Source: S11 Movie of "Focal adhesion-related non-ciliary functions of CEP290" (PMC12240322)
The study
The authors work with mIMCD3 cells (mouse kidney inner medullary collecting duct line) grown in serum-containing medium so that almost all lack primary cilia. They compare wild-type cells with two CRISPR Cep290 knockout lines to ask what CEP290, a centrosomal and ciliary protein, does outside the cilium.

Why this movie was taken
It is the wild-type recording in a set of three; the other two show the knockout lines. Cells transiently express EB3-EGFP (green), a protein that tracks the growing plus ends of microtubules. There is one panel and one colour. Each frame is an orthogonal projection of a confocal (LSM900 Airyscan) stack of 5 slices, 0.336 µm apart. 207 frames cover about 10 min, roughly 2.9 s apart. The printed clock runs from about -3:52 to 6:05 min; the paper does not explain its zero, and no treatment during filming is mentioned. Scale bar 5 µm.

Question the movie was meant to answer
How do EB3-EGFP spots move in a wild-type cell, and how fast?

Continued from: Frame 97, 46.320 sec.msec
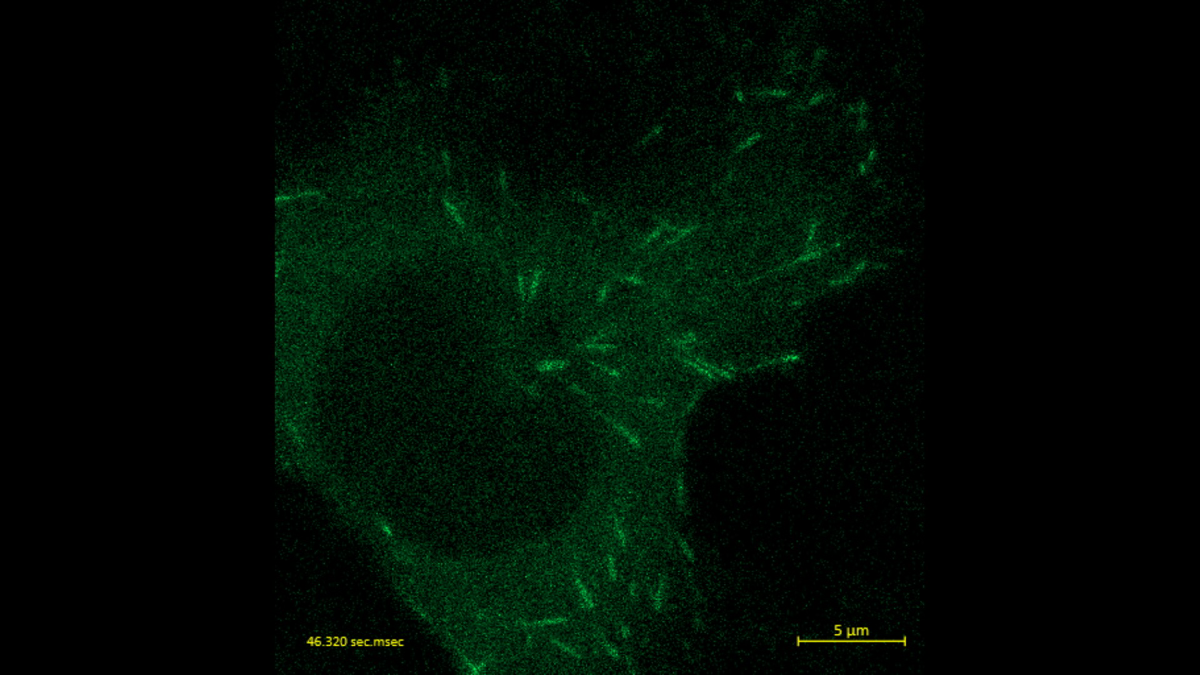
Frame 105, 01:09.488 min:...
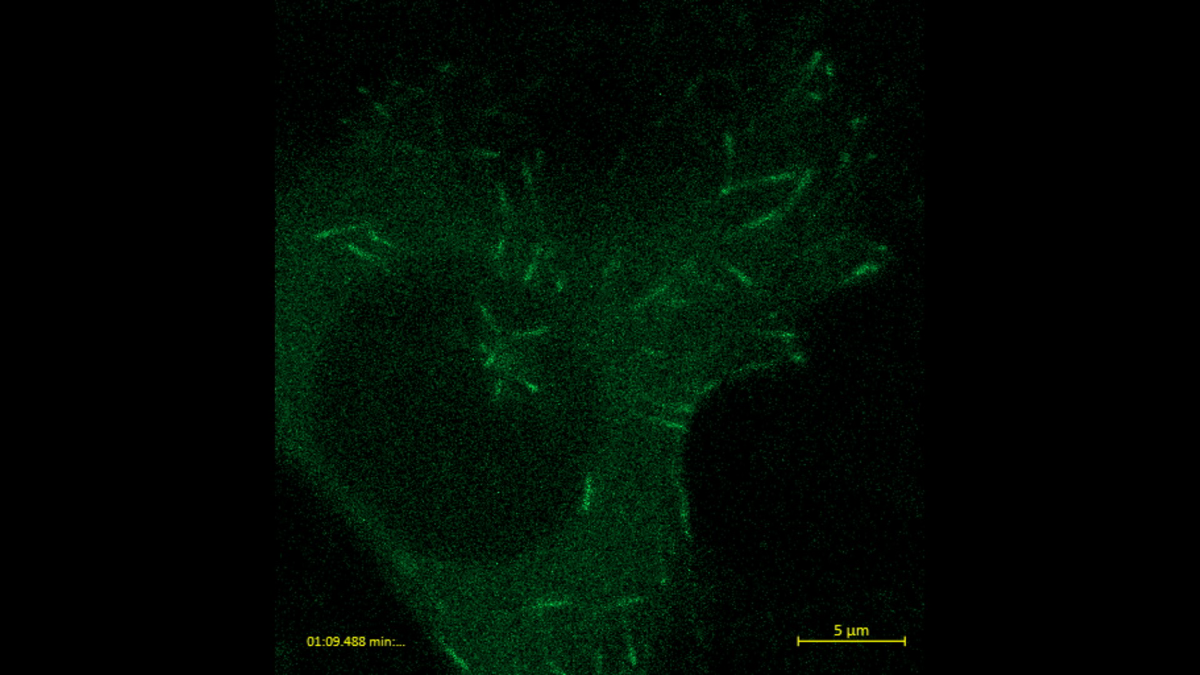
The centrosomal region fires twice in quick succession, ending in an almost all-round spray. Few EB3 comets remain there at 49 s; a compact bright spray forms by 55–58 s and its tips leave in several directions. By 64–67 s a star of short comets has replaced it, opening outward by 69 s, including across the nucleus. Emission direction thus varies between pulses, though nucleation and regrowth remain indistinguishable.

The cohort already leaving at 46 s crosses to the concave edge at about 0.3 µm/s on average, perhaps faster at first, although overlapping tips blur this. Its leading end then hardly advances beside the margin. A pair heading for the upper margin likewise slows from about 0.3 to 0.15–0.2 µm/s, again suggesting peripheral resistance or upward tilt.

EB3 also persists along the concave edge to a corner of the protrusion without extending it, probably as successive ends arrive and stop. Beyond the nucleus, the earlier fan thins as its comets disperse or disappear.

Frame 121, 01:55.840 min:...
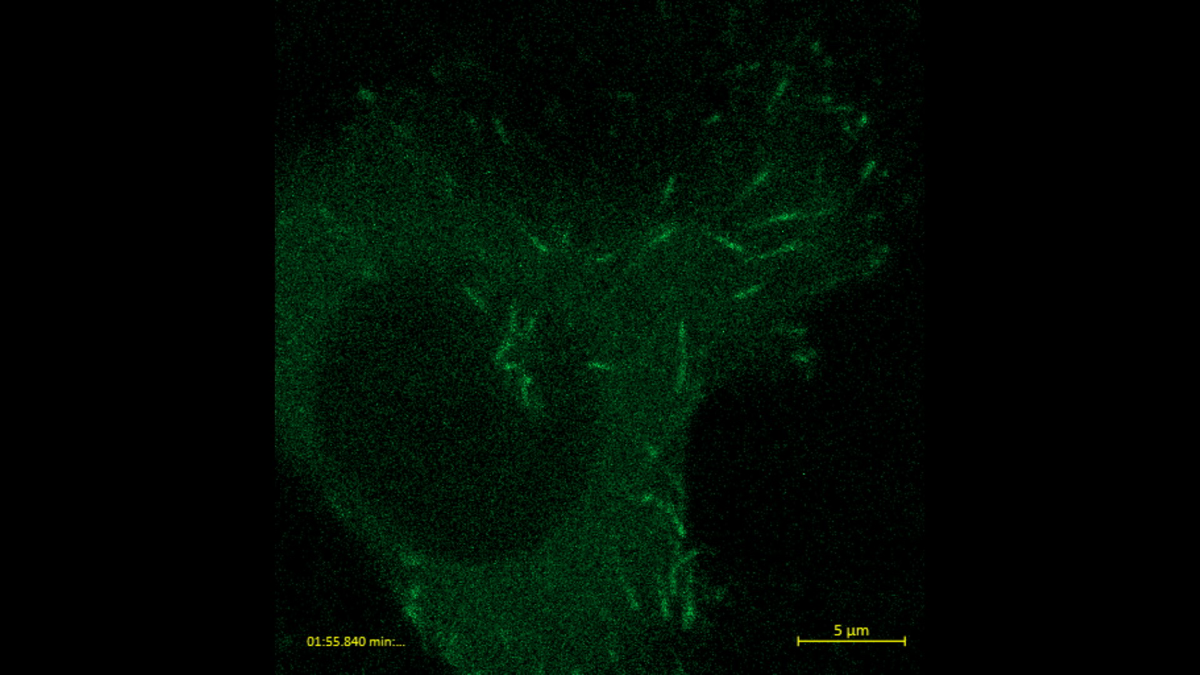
The centrosomal region empties, then rebuilds more slowly than before. The all-round spray has largely dispersed by 78 s and only a few EB3 comets appear there until about 101 s. They crowd together by 107 s and open into another spray by 116 s. Successive strong gatherings are thus about 45–55 s apart here, against roughly 25–35 s for those of the previous two minutes, so emission is pulsed but shows no fixed rhythm.

Ends released at 69 s probably feed the next wave in the neck: comets line its concave edge by 93 s, form a near-parallel sheaf by 101–107 s, then gather along the margin's far arm, a delay that fits growth near 0.3 µm/s.

One long apparent run follows the upper margin into the protrusion for 38 s, averaging about 0.26 µm/s and slowing from 0.3 to 0.2. At the protrusion's corner, comets bend and cross, then fade by 116 s, so EB3 there reflects successive arrivals rather than a permanent deposit.

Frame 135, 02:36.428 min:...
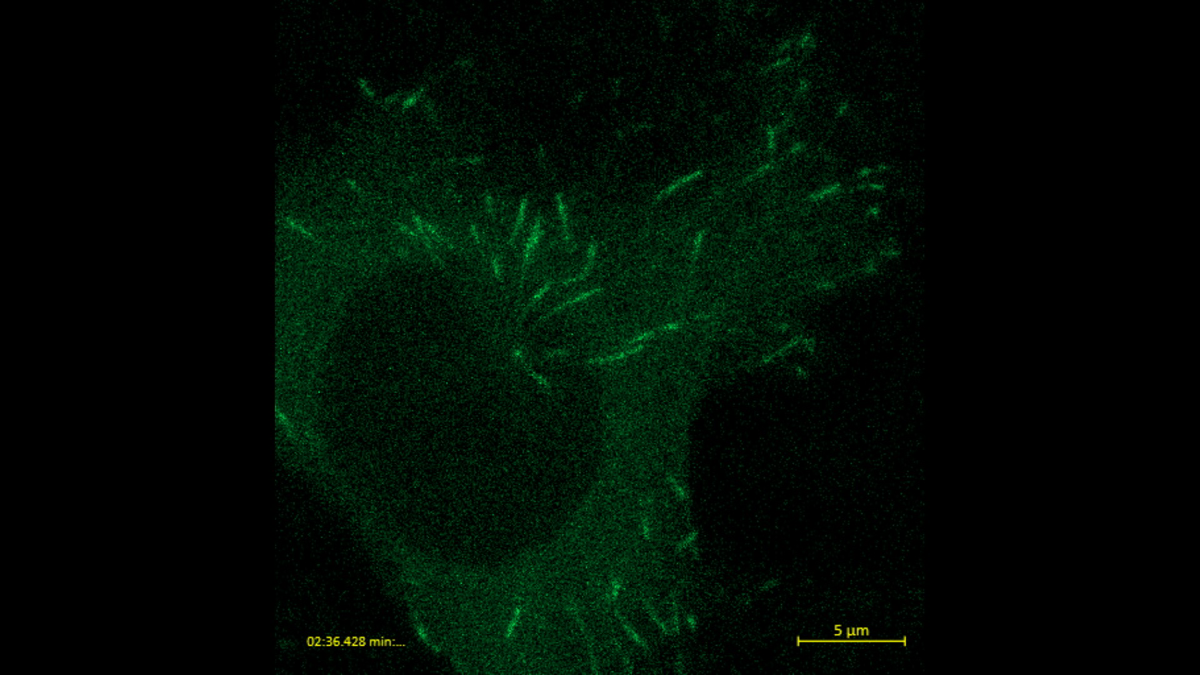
The centrosomal region turns its output toward the upper margin and protrusion and keeps supplying it almost without a gap. EB3 comets regroup there by 2:10, fan upward at 2:16–2:22, form a file by 2:30 and spread into a broad fan by 2:36. Overlapping cohorts blur the pulses seen earlier, so emission varies in rate rather than simply switching on and off.

The neck beside the concave edge loses supply meanwhile. Its last wave grows past the nucleus into the far cytoplasm by about 2:16, leaving the neck sparse; only a few tips follow that margin at 2:36. Two staggered ends now head toward the neck and protrusion base at roughly 0.4 µm/s, probably along a shared track.

One tip crossing into the protrusion probably averages 0.35 µm/s over 20 s, while another beside the upper margin grows at about 0.3. At the far upper corner, a long comet hardly advances from 2:16 to 2:22, consistent with stalling at the cortex.

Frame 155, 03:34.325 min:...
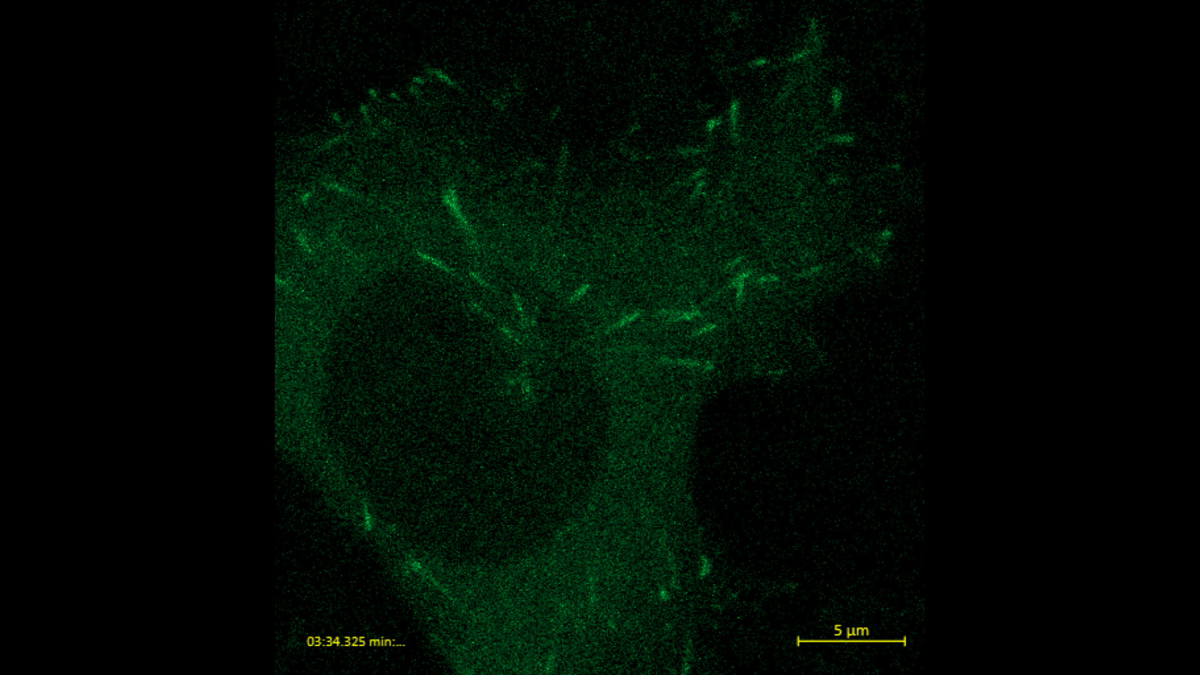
The centrosomal region's broad output lapses, then resumes along two narrower routes. The upward fan reaches the peripheral cytoplasm by 2:56, leaving few EB3 comets at its source until about 3:05, so the nearly gap-free supply noted earlier was temporary. Comets crowd there again at 3:14. By 3:25–3:34 they form files, one along the nuclear border toward the upper margin away from the protrusion, the other toward the protrusion base. This repeated use of narrow paths again suggests guidance by older microtubules.

Several fan tips average about 0.2–0.25 µm/s toward the upper margin and protrusion, slower than those in open cytoplasm earlier. By 3:34 the margin opposite the protrusion carries a row of short comets, probably later arrivals growing slowly or losing their EB3 caps as growth stops. Meanwhile the far cytoplasm, busy at 2:45–2:56, thins out as few replacements enter the neck.

The concave edge still holds its place, but since the start the bright cytoplasm has crept about 1 µm into the dim bay between protrusion and opposite margin, and the dark nuclear area has grown by about 15% as its notch narrows. The thin cytoplasm may be filling slightly, or the imaged slices may be settling toward the substrate.

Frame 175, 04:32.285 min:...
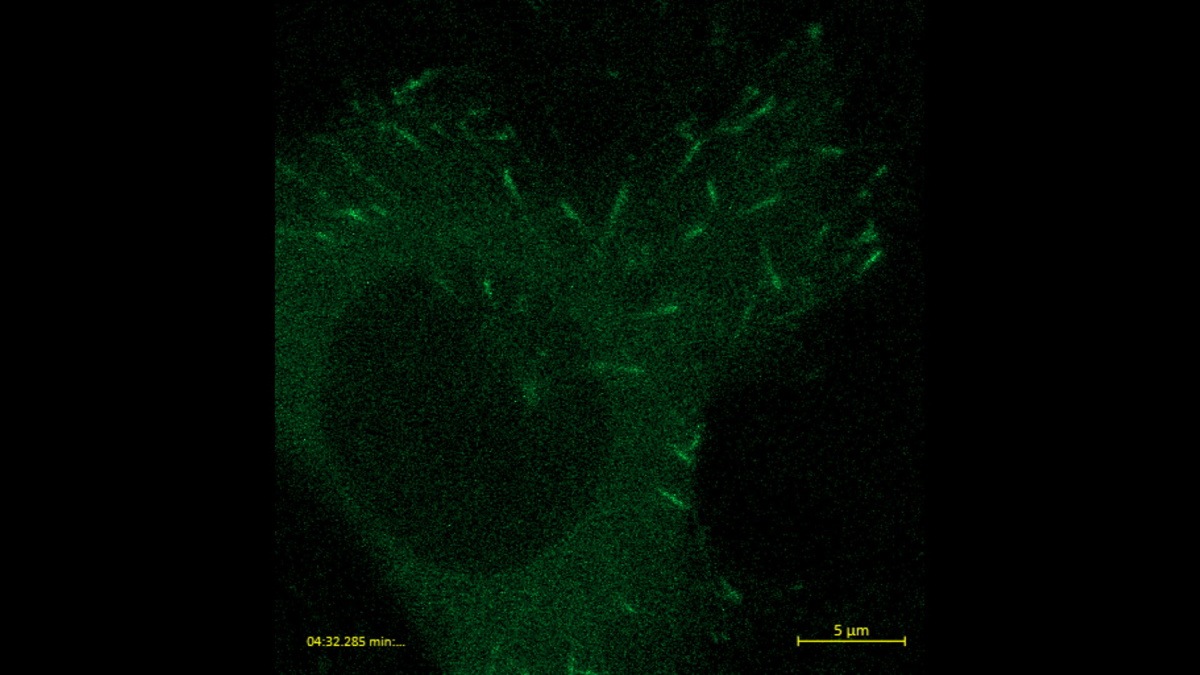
The centrosomal region sends out one more modest pulse, then begins to leave the imaged slices. EB3 comets leave it at 3:43, are few by 3:55, then gather again from 4:03 into a compact focus at 4:12. By 4:23 they have split between the nuclear border and the neck, and at 4:32 only a blurred patch remains. Over the same half minute the notch in the nuclear outline darkens as it closes, so the loss of EB3 there probably reflects depth as much as reduced emission.

In the protrusion, one plus end grows for 29 s at about 0.23 µm/s, slowing from 0.27 to 0.2 as it nears the upper margin, along the path a leader took before it. A second holds roughly 0.3 µm/s for 20 s deeper inside, again linking slower growth to the periphery. A tip entering the neck averages about 0.3 µm/s, if it is the same one throughout.

The concave edge is regaining supply: short comets meet it from 4:23 and point both ways along it by 4:32. The opposite upper margin stays populated, suggesting continued arrivals, while the far cytoplasm beyond the nucleus remains sparse.

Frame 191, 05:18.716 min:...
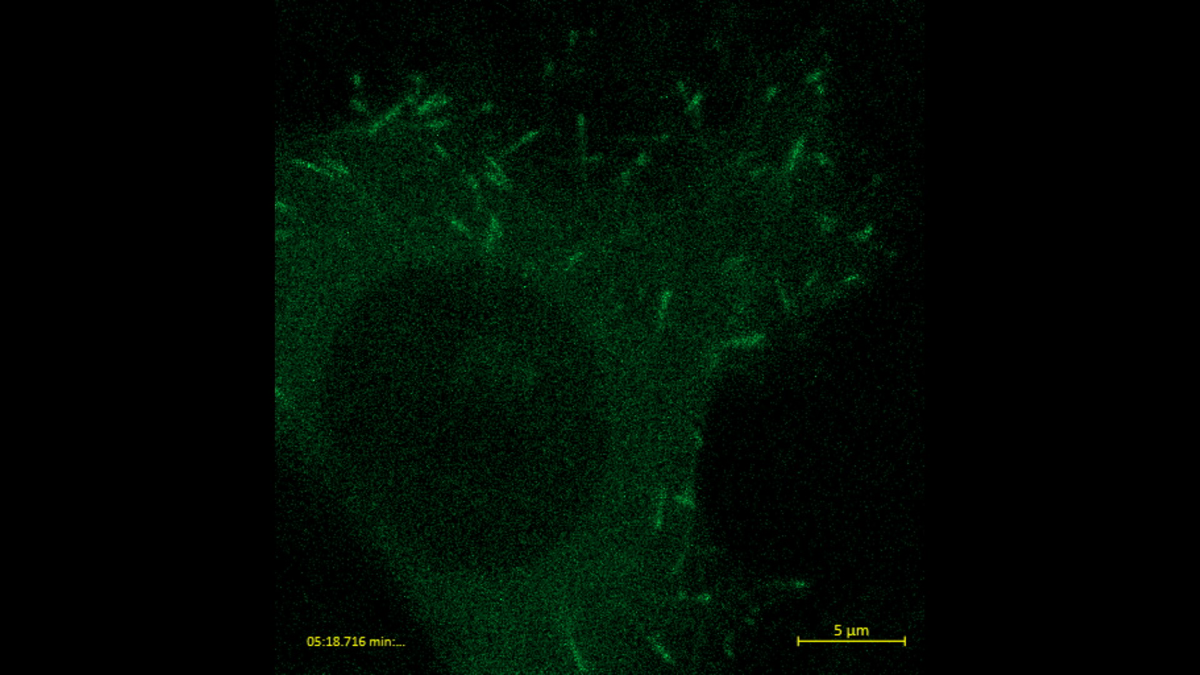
The centrosomal region has now largely left the imaged slices, so its activity can no longer be judged, while ends already released finish growing at the periphery. The notch that held it fills with the dark of the nucleus, which becomes a complete oval, and the thin cytoplasm between protrusion and opposite margin brightens at the same time. Both fit slices that have settled toward the substrate, though a rolling nucleus or slight spreading could contribute. In 3T3 fibroblasts the centrosomal comet cluster and the growing ends near the margin lie at least 3 µm apart in depth [PMC6698575], so a small shift could hide one and reveal the other.

One tight group still crosses from the nuclear border by 4:46 to the concave edge's protrusion-side corner by 5:04, at about 0.25 µm/s. It then slows to roughly 0.15 as one comet bends into the protrusion.

In the protrusion, a comet stretching to nearly 4 µm heads for the upper margin at about 0.25 µm/s, then shortens and stalls by about 5:15, as expected if slower growth leaves less EB3-binding lattice; overlapping ends could exaggerate its length. The interior then empties.

Comets running down the concave edge's far arm resupply the far cytoplasm. Others become plain in the dim bay, where only faint ones showed before.

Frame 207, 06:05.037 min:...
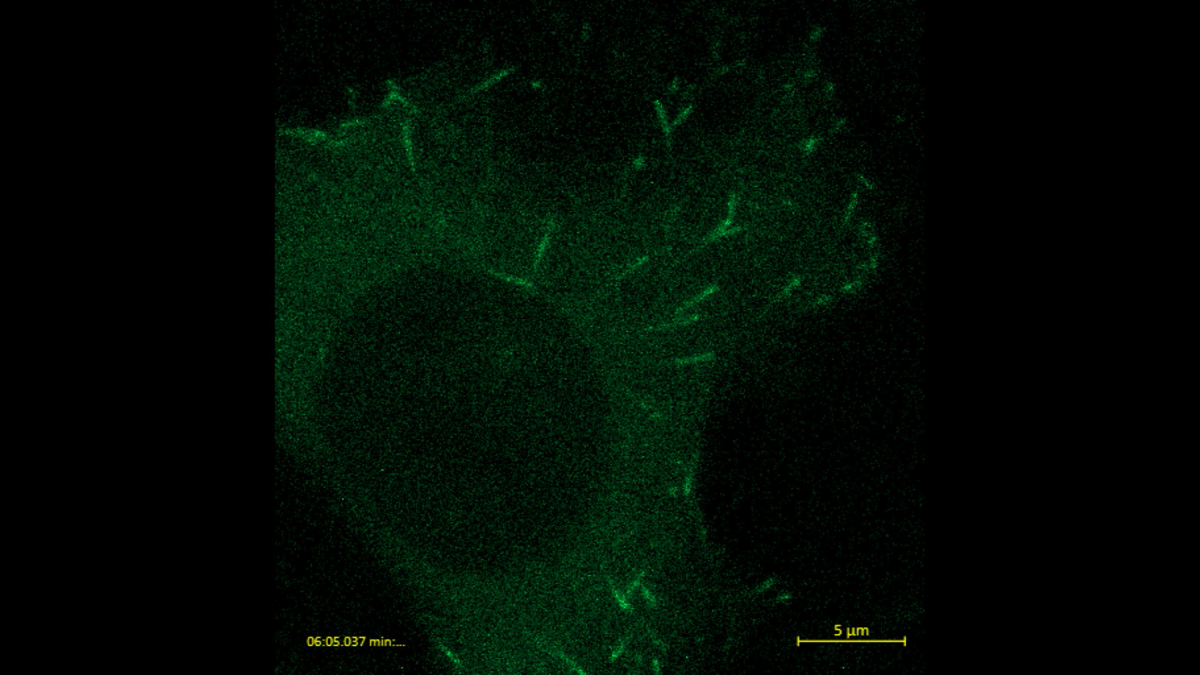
The cell refills the emptied protrusion with plus ends, which arrive from the nuclear border because their source is no longer in view. The nucleus still shows as a full oval without its notch, so the absence of a bright spray says nothing about whether the centrosome is active. A file of EB3 comets runs from the nuclear border down the neck by 5:33. By 5:56 a bright streak about 3 µm long enters the protrusion base, and by 6:05 several near-parallel ends follow, two more forking ahead. They may come from the hidden centrosome or restart on older microtubules beside the nucleus.

One tip grows about 6 µm up through the protrusion from about 5:15 to 5:40, averaging 0.23 µm/s. Another holds roughly 0.25 µm/s until 5:41, then slows sharply and shortens well inside, so slowing is not confined to the cortex, unless that tip left the slices.

Short comets finally line the protrusion's rounded corner without extending it. Across the recording, tracked tips typically grow at about 0.2 µm/s away from margins and about 0.12 µm/s within 1 µm of one, and the steadiest in open cytoplasm reach 0.25–0.35.

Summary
This cell maintains its microtubule array by continually renewing growing ends. EB3-EGFP marks them as comets, most growing away from a focus in a notch of the nuclear outline, probably the centrosome. The focus releases tips in irregular pulses. Gatherings peak near -1:20, -0:58, -0:23, 0:06, 0:32, 0:58–1:07 and 1:53, about 25–55 s apart without a fixed rhythm, and their favoured direction shifts: toward the protrusion near zero, almost all round at 1:04–1:09, and toward the upper margin and protrusion by 2:36. Narrower files follow at 3:14–3:34 and a last pulse at about 4:15. From about 4:32 the notch closes, the nucleus becomes a full oval and the thin cytoplasm between protrusion and opposite margin brightens. The imaged slices have probably settled toward the substrate and lost the centrosome, so the missing sprays are not evidence that it stopped.

Released tips cross the cytoplasm in waves. At margins many slow, bend along the edge or lose their EB3, and others keep growing. The concave edge holds its place within about half a micrometre; the apparent footprint grows by about 14%, mostly where thin cytoplasm brightens, which could be slight spreading or the depth shift.

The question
Largely answered for this cell, in projection. EB3 comets move along straight or gently curved paths, often following one another; of about 420 followed runs, 86% head away from the focus and about 5% toward it. Median projected speed is 0.18 µm/s (11 µm/min), with the middle half at 0.13–0.24. Tips more than 2 µm from a margin have a median of 0.20, those within 1 µm about 0.12. The steadiest runs in open cytoplasm reach 0.25–0.35, and a few short ones 0.4. Projection hides vertical growth, so true speeds are somewhat higher, and runs too short or too crowded to follow are missed. One cell cannot represent wild type. Followed the same way, the two knockout recordings give medians of 0.15 and 0.16, slightly slower, but with one cell each and different cell shapes this does not establish an effect of CEP290.

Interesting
1. The centrosomal region emits tips in irregular, direction-shifting pulses. Nucleation, release or regrowth there may fluctuate. Confidence is moderate until about 4:20; after that the focus is probably out of view. A centrosome marker, labelled tubulin and deeper, faster stacks would separate these possibilities.

2. Plus ends slow near margins, to about 60% of interior speed. Cortical resistance or local regulators could cause this. Confidence is high that projected speed falls and low about why, because upward tilt would look similar. In 3T3 fibroblasts, ends near the margin grow at a median of 21 µm/min [PMC6698575], faster than here, so such slow edge growth is not universal. Three-dimensional tracking, then perturbing actin or cortical plus-end factors such as CLASPs, would test it.

3. The concave edge sends tips both ways along its curve (-1:09, 0:46, 4:32), and comets repeatedly share paths. Approach angle and older microtubules may together direct growth. Confidence is high for the shared routes and low for the mechanism. Imaging EB3 with a whole-microtubule label would show whether tracks pre-exist, and cells on micropatterned concave edges would test the role of angle.

